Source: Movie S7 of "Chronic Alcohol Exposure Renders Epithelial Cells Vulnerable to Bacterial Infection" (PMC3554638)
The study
The authors grow Caco-2 human intestinal epithelial cells with 0.2% (v/v) ethanol, or 0.2% water as control, given daily for about two months. They then add pathogenic bacteria to scratch-wounded or intact confluent monolayers and follow the cells by time-lapse microscopy.

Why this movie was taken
It belongs to the intact (unwounded) monolayer experiments, in which several bacterial species were tested one by one. Here both monolayers were infected with Listeria monocytogenes (strain EGD) at a multiplicity of infection of about 5. Left panel: control (water-treated) cells; right panel: EtOH (long-term ethanol-treated) cells. Grey is the phase-contrast image; red is propidium iodide, a nuclear dye that intact cells exclude, so red marks dead or dying cells. Bacteria carry no stated label. One image every 15 min at 200× magnification; the printed clock runs from 0 to about 15 h. No scale bar is visible in the frames supplied.

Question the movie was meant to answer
Does long-term ethanol treatment change how much cell death occurs in a Caco-2 monolayer infected with L. monocytogenes, and when?

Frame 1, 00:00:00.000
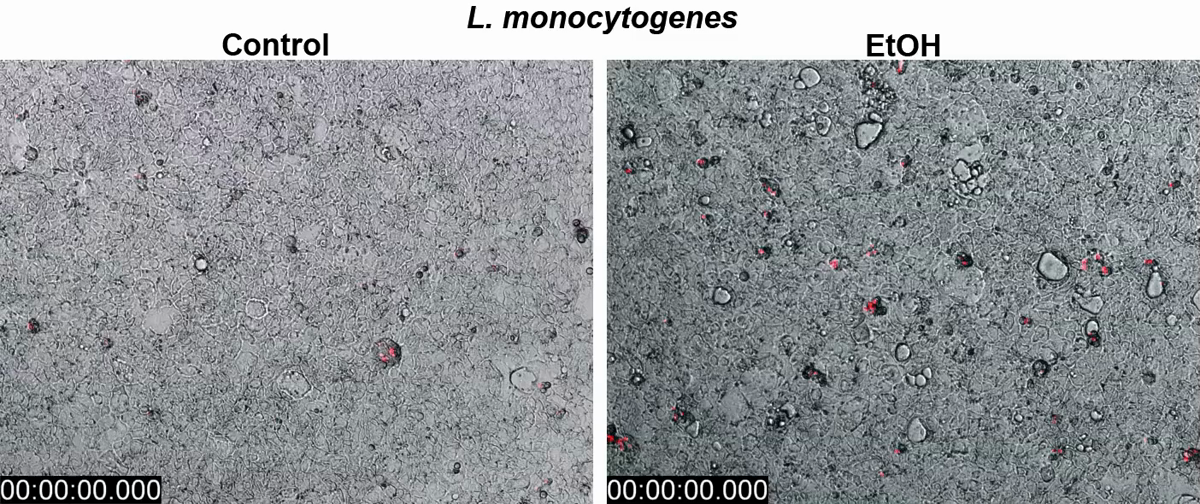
Caco-2 cells, a human colon carcinoma line, form a tight epithelial sheet once confluent, joined by tight junctions and E-cadherin contacts, that stands in for the gut lining. In other work, L. monocytogenes enters such cells by binding its internalin A to exposed E-cadherin, escapes the vacuole with listeriolysin O, multiplies in the cytosol and spreads between neighbours on ActA-driven actin tails. Because this life depends on living host cells, infection need not kill them quickly. The experiment asks whether two months of ethanol alters that tolerance, with propidium iodide reporting cells whose membranes have failed.

At time zero both sheets are continuous, with closely packed cells and no ragged gaps. The control is a cobblestone of cell borders with a few rounded, dark, partly propidium iodide-positive cells, a few small cavities, and one smooth pale patch that could be a shallow blister or a thin spot. The ethanol-treated sheet already carries several times more propidium iodide-positive sites (about 37 against 4 to 7), often in small clusters, and more large, smooth-edged blister-like structures, possibly fluid-filled vacuoles or lumens. This death probably reflects background turnover or ethanol stress, since infection has barely begun; the study's uninfected ethanol-treated field also starts with more stained cells than its control (Movie S2). Later killing must be judged against each sheet's own baseline. Individual bacteria cannot be identified here.

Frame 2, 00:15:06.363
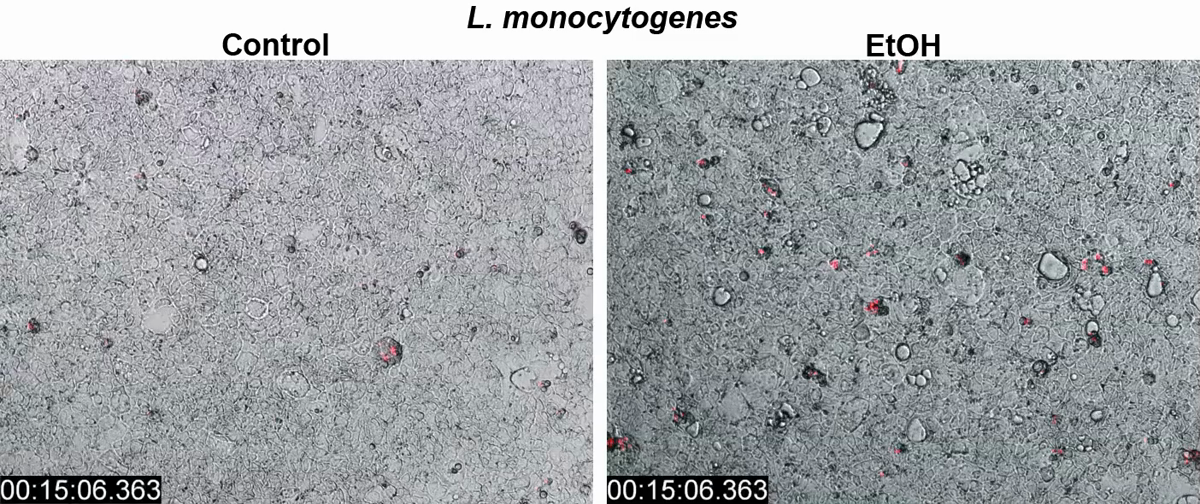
Fifteen minutes in, neither Caco-2 sheet shows a detectable death response to *Listeria*. Both stay continuous, the control cells keep their cobblestone borders, and the propidium iodide-positive cells are essentially the same ones in the same places, with no clear new cluster in either panel. The ethanol-treated sheet keeps its higher load of dead cells and its large blister-like structures. This persistence supports reading those dead cells as a pre-existing baseline, since cells that lost membrane integrity before the movie keep their stained nuclei until they are shed or break down.

The lack of change fits the infection's pace. In other work, bacteria at this stage are mostly still settling, adhering or entering, and escape from the vacuole and cytosolic growth take longer. At about five bacteria per cell, many cells may not yet be infected, and intact junctions probably hide much of the E-cadherin. Uptake cannot be seen here, so this frame says nothing yet about whether ethanol alters later killing.

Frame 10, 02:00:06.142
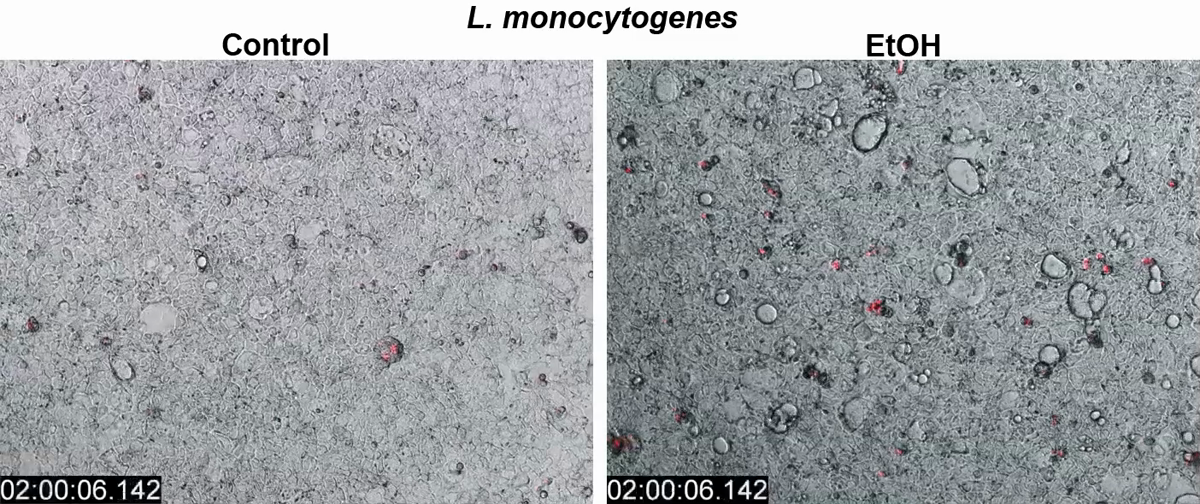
The ethanol-treated Caco-2 cells are moving fluid rather than dying in any wave: their blister-like structures fill, merge and collapse, while the propidium iodide-positive cells remain largely the same ones. One round blister grows from almost nothing to a stable sphere within about an hour. A neighbour swells by 01:15, then has collapsed by 01:45 without visible new stain there, although the recording barely refreshes colour at this stage and could miss faint stain. Elsewhere, a cluster of small vesicles gives way to one large cavity, probably by coalescence. This supports the earlier reading of fluid-filled compartments.

In other work, Caco-2 cells pump ions and water into lumens, intracellular vacuoles or domes beneath the sheet; collapse would mean leakage or emptying. These images cannot tell those apart. The control sheet shows only a few such changes, including one new oval cavity, and also no clear rise in death. *Listeria* is not needed for this behaviour: blisters predated infection, and the study's uninfected sheets, control and ethanol-treated, also form and lose cavities (Movie S2). Ethanol-altered transport or adhesion may explain why this sheet has more. Two hours in, neither sheet shows a wave of killing.

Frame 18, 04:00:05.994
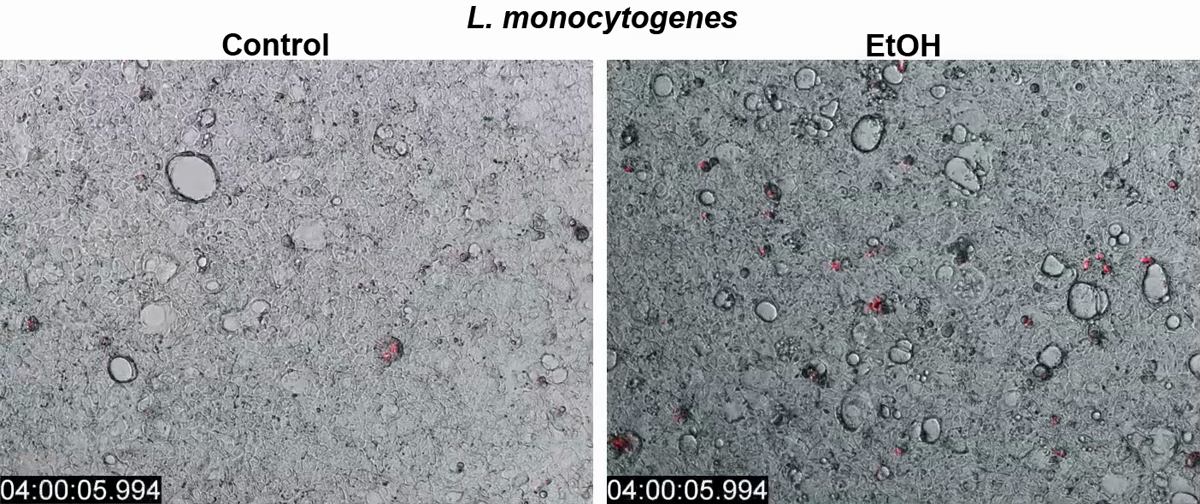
The control Caco-2 sheet has now joined in the fluid movement, still without a visible rise in death. One large cavity appears between 02:15 and 02:45 where cobblestone had been, expands until about 03:15, then holds with a sharp rim. Another opens by 03:15 and is flat by 04:00, with no visible propidium iodide-positive nucleus left behind. An older oval cavity rounds up. Fast filling followed by a plateau or sudden loss suggests pumped fluid building pressure until inflow balances leakage or the cavity empties. If these are domes, as in other transporting epithelia, the junctions must still hold fluid.

In the ethanol-treated sheet, a lobed cavity becomes rounder, another enlarges, and one large cavity buckles and partly deflates. The dead cells there are essentially unchanged. The control's cavities show that ethanol may raise their number but is not required for them. Nor is infection: uninfected sheets of both kinds make similar cavities while staying intact (Movie S2), so filling and emptying alone are not signs of *Listeria* damage. Four hours in, neither sheet shows a wave of killing, which is compatible with bacteria growing inside living hosts but does not demonstrate it.

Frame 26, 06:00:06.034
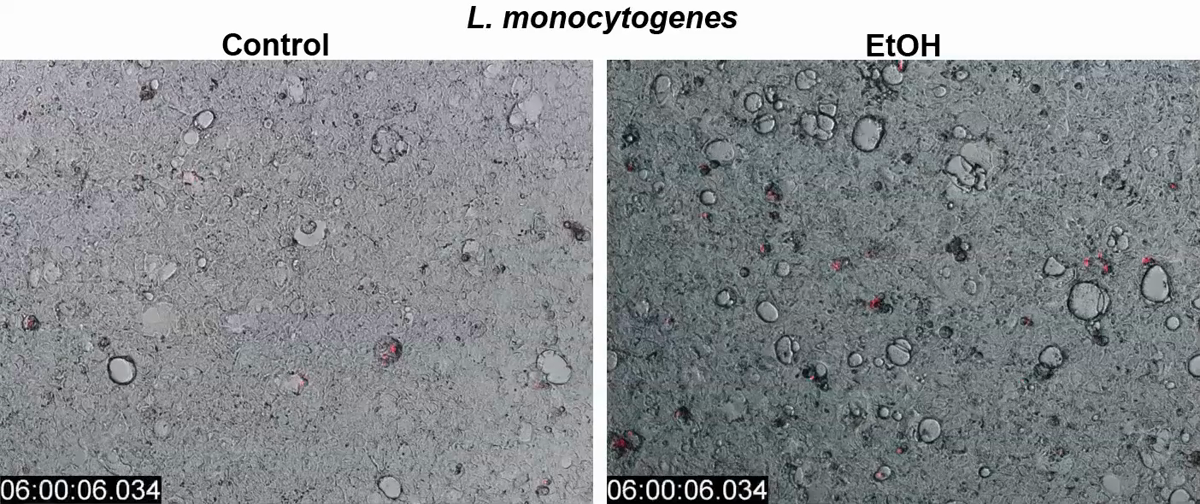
The control Caco-2 sheet now shows its first new deaths, at sites where cavities had emptied. Its largest cavity holds until at least 04:15 and collapses to a small remnant by 04:45; propidium iodide is visible there by 05:45. A second cavity, which had flattened and then refilled by 04:15, shrinks again by 04:45 and shows stain by 05:30. Refilling means its lining cells could still pump and seal after one collapse. The death may have begun earlier than it appears, because the recording's colour hardly refreshes until 05:45, so the true lag between emptying and membrane failure is unknown. Rupture may damage the lining cells, or already failing cells may lose the seal first; *Listeria*'s role is unresolved.

Not every cavity takes this path. A third control cavity narrows to a crescent without clear staining, while a vesicle cluster becomes one scalloped cavity, probably by fusion. In the ethanol-treated sheet, a lobed cavity crumples and others form or enlarge, but its propidium iodide-positive cells are mostly the old ones, whose dimming follows the darkening picture and need not mean cell loss. Death remains local at six hours, with no spreading foci, and ethanol has not visibly accelerated it.

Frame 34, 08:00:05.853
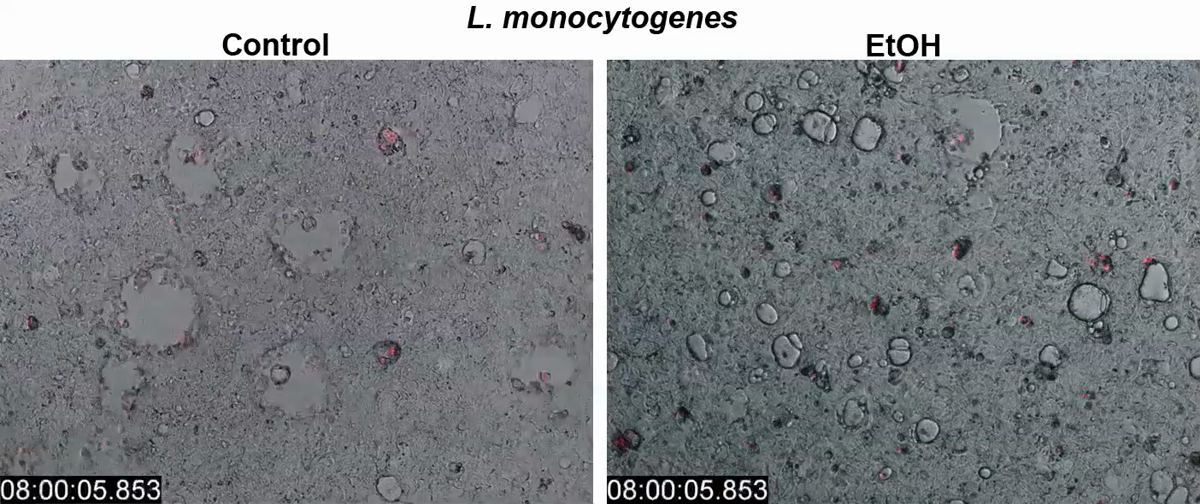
The control Caco-2 sheet is now coming apart, as weak spots open into gaps that widen mainly after 07:15. By 08:00 about seven flat patches with ragged cellular edges, lacking the sharp rims of filled cavities, interrupt it. At least five lie where cavities emptied, and the largest grows from the smooth pale patch present since the start. One cavity, intact at 06:30, has collapsed by 06:45 with faint propidium iodide already inside, clear by 07:00, so emptying and membrane failure there nearly coincide. The scalloped cavity gains stain from 06:30 while it is still shrinking. The crescent cavity opens without obvious staining. Emptying therefore does not always come clearly before death.

The gaps contain few propidium iodide-positive nuclei for their area, so neighbouring cells probably retract from failed adhesions, or dead cells detach and take their stain out of view; nuclear counts would then underestimate loss. *Listeria* may be weakening junctions or anchorage. Cavity collapse alone is an unlikely cause, since uninfected sheets lose cavities without tearing (Movie S2).

The ethanol-treated sheet takes the same course at only one obvious site: a flat, pale blister beside its crumpled cavity breaks down by 07:00, shows propidium iodide-positive nuclei by 07:15 and is a gap by 07:45, while the crumpled cavity itself empties only by 08:00. A dark cell cluster also gains stain. Most of its cavities persist, so at eight hours the control, not the ethanol-treated sheet, shows more disruption in these fields.

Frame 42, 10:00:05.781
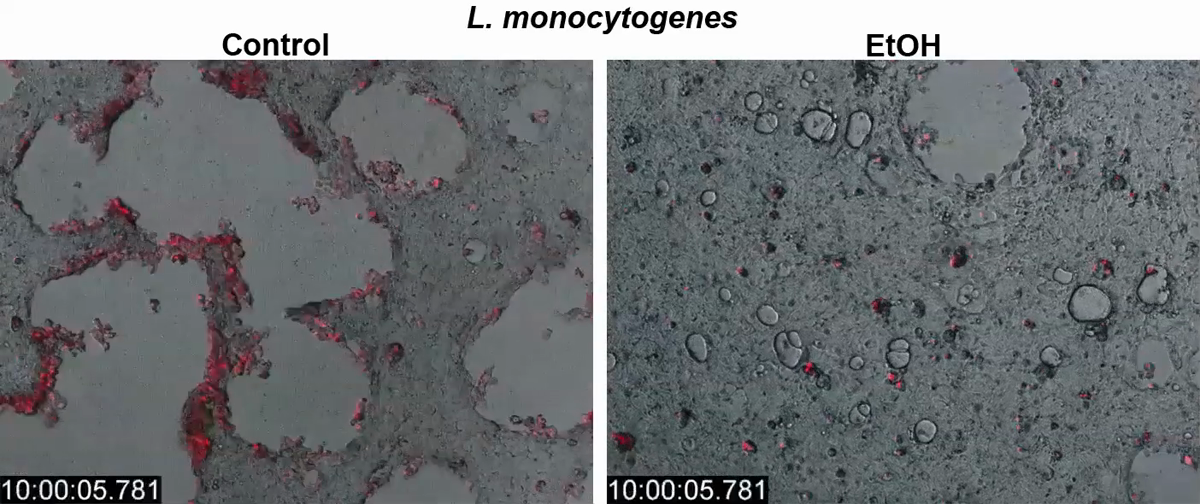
The control Caco-2 sheet is now tearing off its substrate and dying along the torn edges, in its fastest phase: bare area grows from about 3% of the field at 08:00 to about 40% at 10:00. Its gaps widen and merge: two join by 08:45, and the strip between the upper gaps gives way by 09:30. Early widening brings little propidium iodide; rim staining then builds, becoming strong by 09:45. Detachment therefore seems to precede most membrane failure. The cells pile into thick, rounded rims and narrow strands instead of crawling inward, which supports retraction: contractile tension probably peels back cells whose anchorage has failed. *Listeria* toxins such as listeriolysin O could then permeabilise exposed cells, or detachment itself could kill them. Expanding infection foci might produce similar rings, but intact regions remain mostly unstained.

The ethanol-treated sheet follows the same course with fewer openings. Its main gap roughly doubles in width with a sparsely stained rim, a second opens by 09:45, and scattered cells gain stain; only about 2 to 4% of its field is bare at 10:00. In these fields, ethanol treatment accompanies less and later disruption, despite the higher starting death.

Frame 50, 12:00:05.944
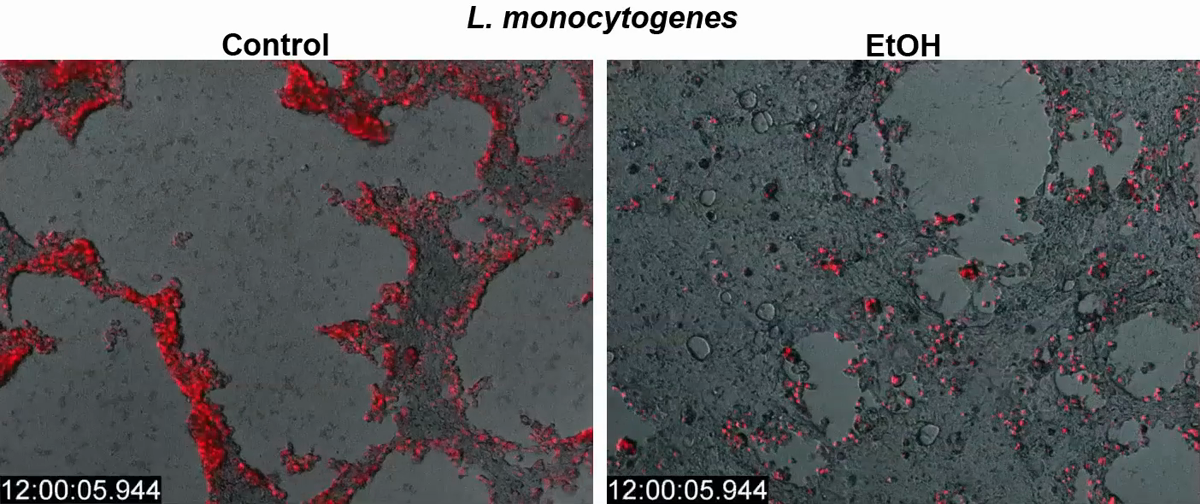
The ethanol-treated Caco-2 sheet has now entered the breakdown the control began earlier, so its apparent protection looks more like delay. It clears about 5% of its field roughly two hours after the control did and about 10% more than three hours after; its stained area runs two or more hours behind. Small openings appear beside its main gap by 10:30, and another opens by 11:00 where cavities had just emptied. Its largest cavity shrinks by 11:45 and is gone by 12:00, as neighbouring gaps join the main one. Propidium iodide-positive cells multiply mostly after 11:15, including many scattered through still-attached areas. Death here is therefore less confined to torn edges than in the control, perhaps through dispersed infection or failing attachment.

The control sheet's retraction slows: bare area reaches about half the field by 10:45, as the remaining strips recoil and condense into cords. Its outline then changes little while propidium iodide brightens, again placing membrane failure after detachment. The widest surviving bridge keeps an unstained core. Fine dark particles accumulate on the control's bare substrate after about 10:30. They are possibly multiplying extracellular *Listeria*: similar patches spread steadily over the bare wounds of *Listeria*-infected sheets in this study (Movie S4). Cell debris remains plausible.

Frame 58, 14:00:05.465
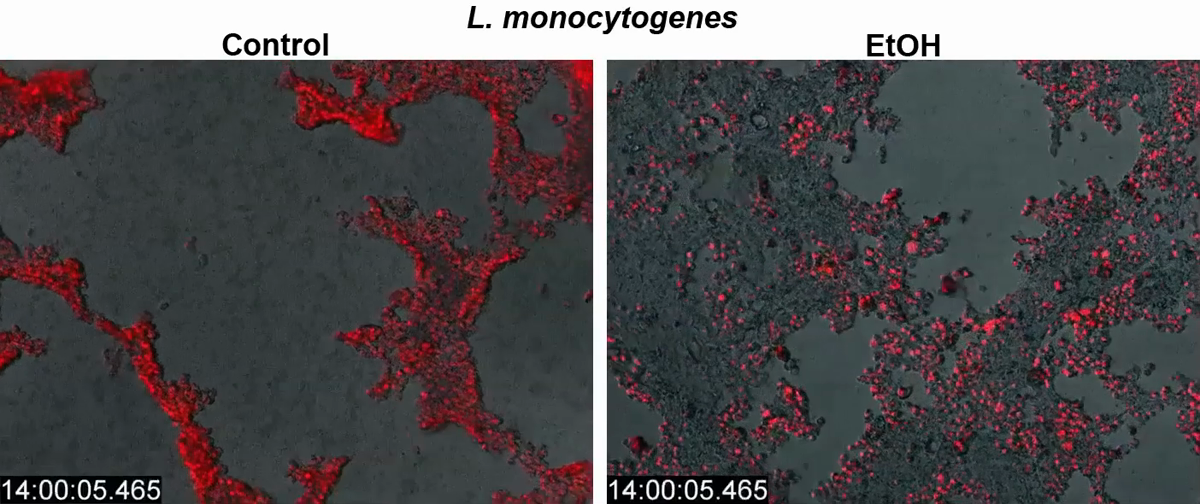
The control Caco-2 sheet is finishing its death with little further tearing. Its wide bridge, whose core was unstained at 12:00, becomes propidium iodide-positive throughout, mostly after 12:45, while its outline barely changes. Thin links from it snap, one below by 12:15 and one toward the neighbouring cord by 12:30. Membrane failure therefore reaches cells away from the torn edges, probably through advancing infection, accumulated toxin or lost survival signals from anchorage.

The ethanol-treated sheet is breaking down fast but differently. Propidium iodide-positive area grows three- to fourfold across its still-attached cells, densest between the gaps and sparser in the region farthest from them. The main gap joins side openings, its edges turning ragged. Most remaining cavities persist to about 13:00, then vanish within roughly an hour, suggesting that fluid pumping or sealing fails as death spreads. Much of this sheet dies in place, as the control's last bridge does, so the detachment-before-death order I inferred from the control's torn edges is not general. Ethanol treatment still accompanies delay rather than prevention in these fields, though piled control cells make staining intensities hard to compare.

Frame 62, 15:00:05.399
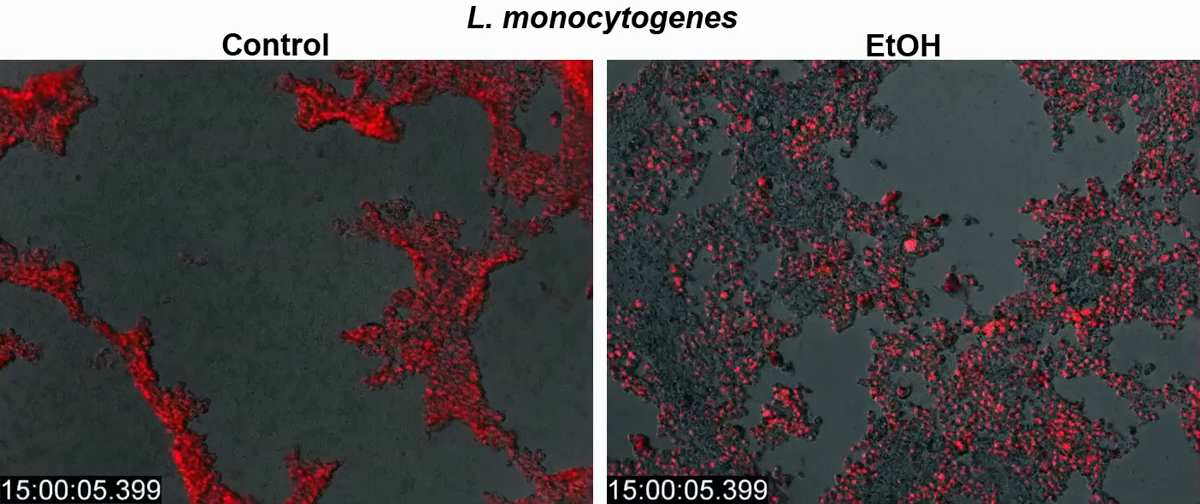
The control Caco-2 sheet has reached its end state: its torn cords and bridge hold almost the same outline for the whole hour, and propidium iodide remains throughout them with no clear further rise. Dead cells can no longer generate the contractile tension that probably drove the tearing, so what remains looks like an inert, adherent residue.

The ethanol-treated sheet is still dying, now mostly in place. Its propidium iodide-positive area grows by about half within the hour, fastest before 14:30, including in the region farthest from the main gaps that was sparsely stained at 14:00. The large gaps barely widen, although a smaller opening grows within that region. Many cells still exclude the dye at 15:00, so the process is unfinished.

In these fields, long-term ethanol accompanies later detachment and more dispersed death, not survival. Infection is the likely driver, because uninfected sheets of both kinds stay intact for 25 hours (Movie S2). Ethanol's part is less secure: in the wounded *Listeria*-infected pair, the ethanol-treated sheet opens gaps first (Movie S4). Slower *Listeria* entry or spread, altered adhesion and tension, or differences between cultures could explain the order here; without bacterial counts or replicate fields, the movie cannot choose.

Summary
Caco-2 cells form a sealed sheet held by cell junctions and substrate anchorage, and cells that lose membrane integrity admit propidium iodide. Both sheets began continuous, with more dead cells and cavities in the ethanol-treated one. For about four hours the visible activity was cavities filling, merging and collapsing, probably by fluid transport, with no wave of death; uninfected sheets do this too (Movie S2). New control deaths were visible by 05:30 to 05:45 where cavities had emptied. By 08:00 about seven gaps interrupted the control sheet, against one obvious gap in the ethanol-treated sheet. The control cells then retracted into cords, fastest between about 08:15 and 10:00, when bare area reached about 40% of the field. Propidium iodide rose along their edges and, after 12:45, through the last broad bridge. The ethanol-treated sheet broke down mainly after 10:30. Its cavities vanished around 13:00 to 14:00, and death spread among still-attached cells. At 15:00 the control remnants were stained throughout, while many ethanol-treated cells still excluded dye. *Listeria* infection probably drives this, since uninfected sheets stay intact for 25 hours, but entry, growth inside cells and toxin action were not visible.

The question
The movie answers this partly. In these fields, the ethanol-treated sheet starts with more dead cells (00:00), but its infection-period breakdown is roughly two to three hours later and less complete. At 08:00 the control has more gaps; at 12:00 it is mostly bare with strongly stained cords, while the ethanol-treated sheet is largely attached with scattered dead cells. By 15:00 death is widespread in both, and the ethanol-treated sheet is still dying, so delay is better supported than protection. There is no sign that ethanol makes *Listeria* killing worse here. The delay may not be a stable ethanol effect: in wounded *Listeria*-infected sheets the ethanol-treated one opens gaps first (Movie S4). Total death cannot be compared: detached cells leave view, and piled cells inflate staining. One field per condition and unequal baselines leave ethanol's causal role unproven.

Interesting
1. Most early control gaps opened where cavities had emptied. Collapse may break seals or anchorage, or mark cells already failing. The association is clear; the order of emptying and death is not, because stain onset is poorly timed before 05:45 and the two nearly coincide later. Uninfected sheets lose cavities without tearing, so infection probably adds something. Track cavities with junction and membrane markers in infected and uninfected sheets, and inhibit fluid transport.

2. Control cells along gaps mostly detached before staining, whereas many ethanol-treated cells died in place. Lower contractile tension or stronger adhesion after ethanol could explain this, but in Movie S4 it is the ethanol-treated sheet that retracts into thick cords, so culture state may matter more than ethanol. I am fairly confident of the difference here, not of its cause. Measure traction forces and focal adhesions in replicate sheets, and test myosin inhibition with bacterial counts matched.

3. The ethanol-treated sheet held more cavities from the start, and most remaining ones vanished around 13:00 to 14:00 as death spread. Cavities need neither ethanol nor infection (Movie S2), but ethanol may alter ion transport or polarity and raise their number, with infection later ending pumping or sealing. The pattern is clear, the interpretation tentative. Use confocal imaging to separate domes, lumens and vacuoles, measure electrical resistance, and compare wild-type *Listeria* with mutants lacking listeriolysin O or internalin A.

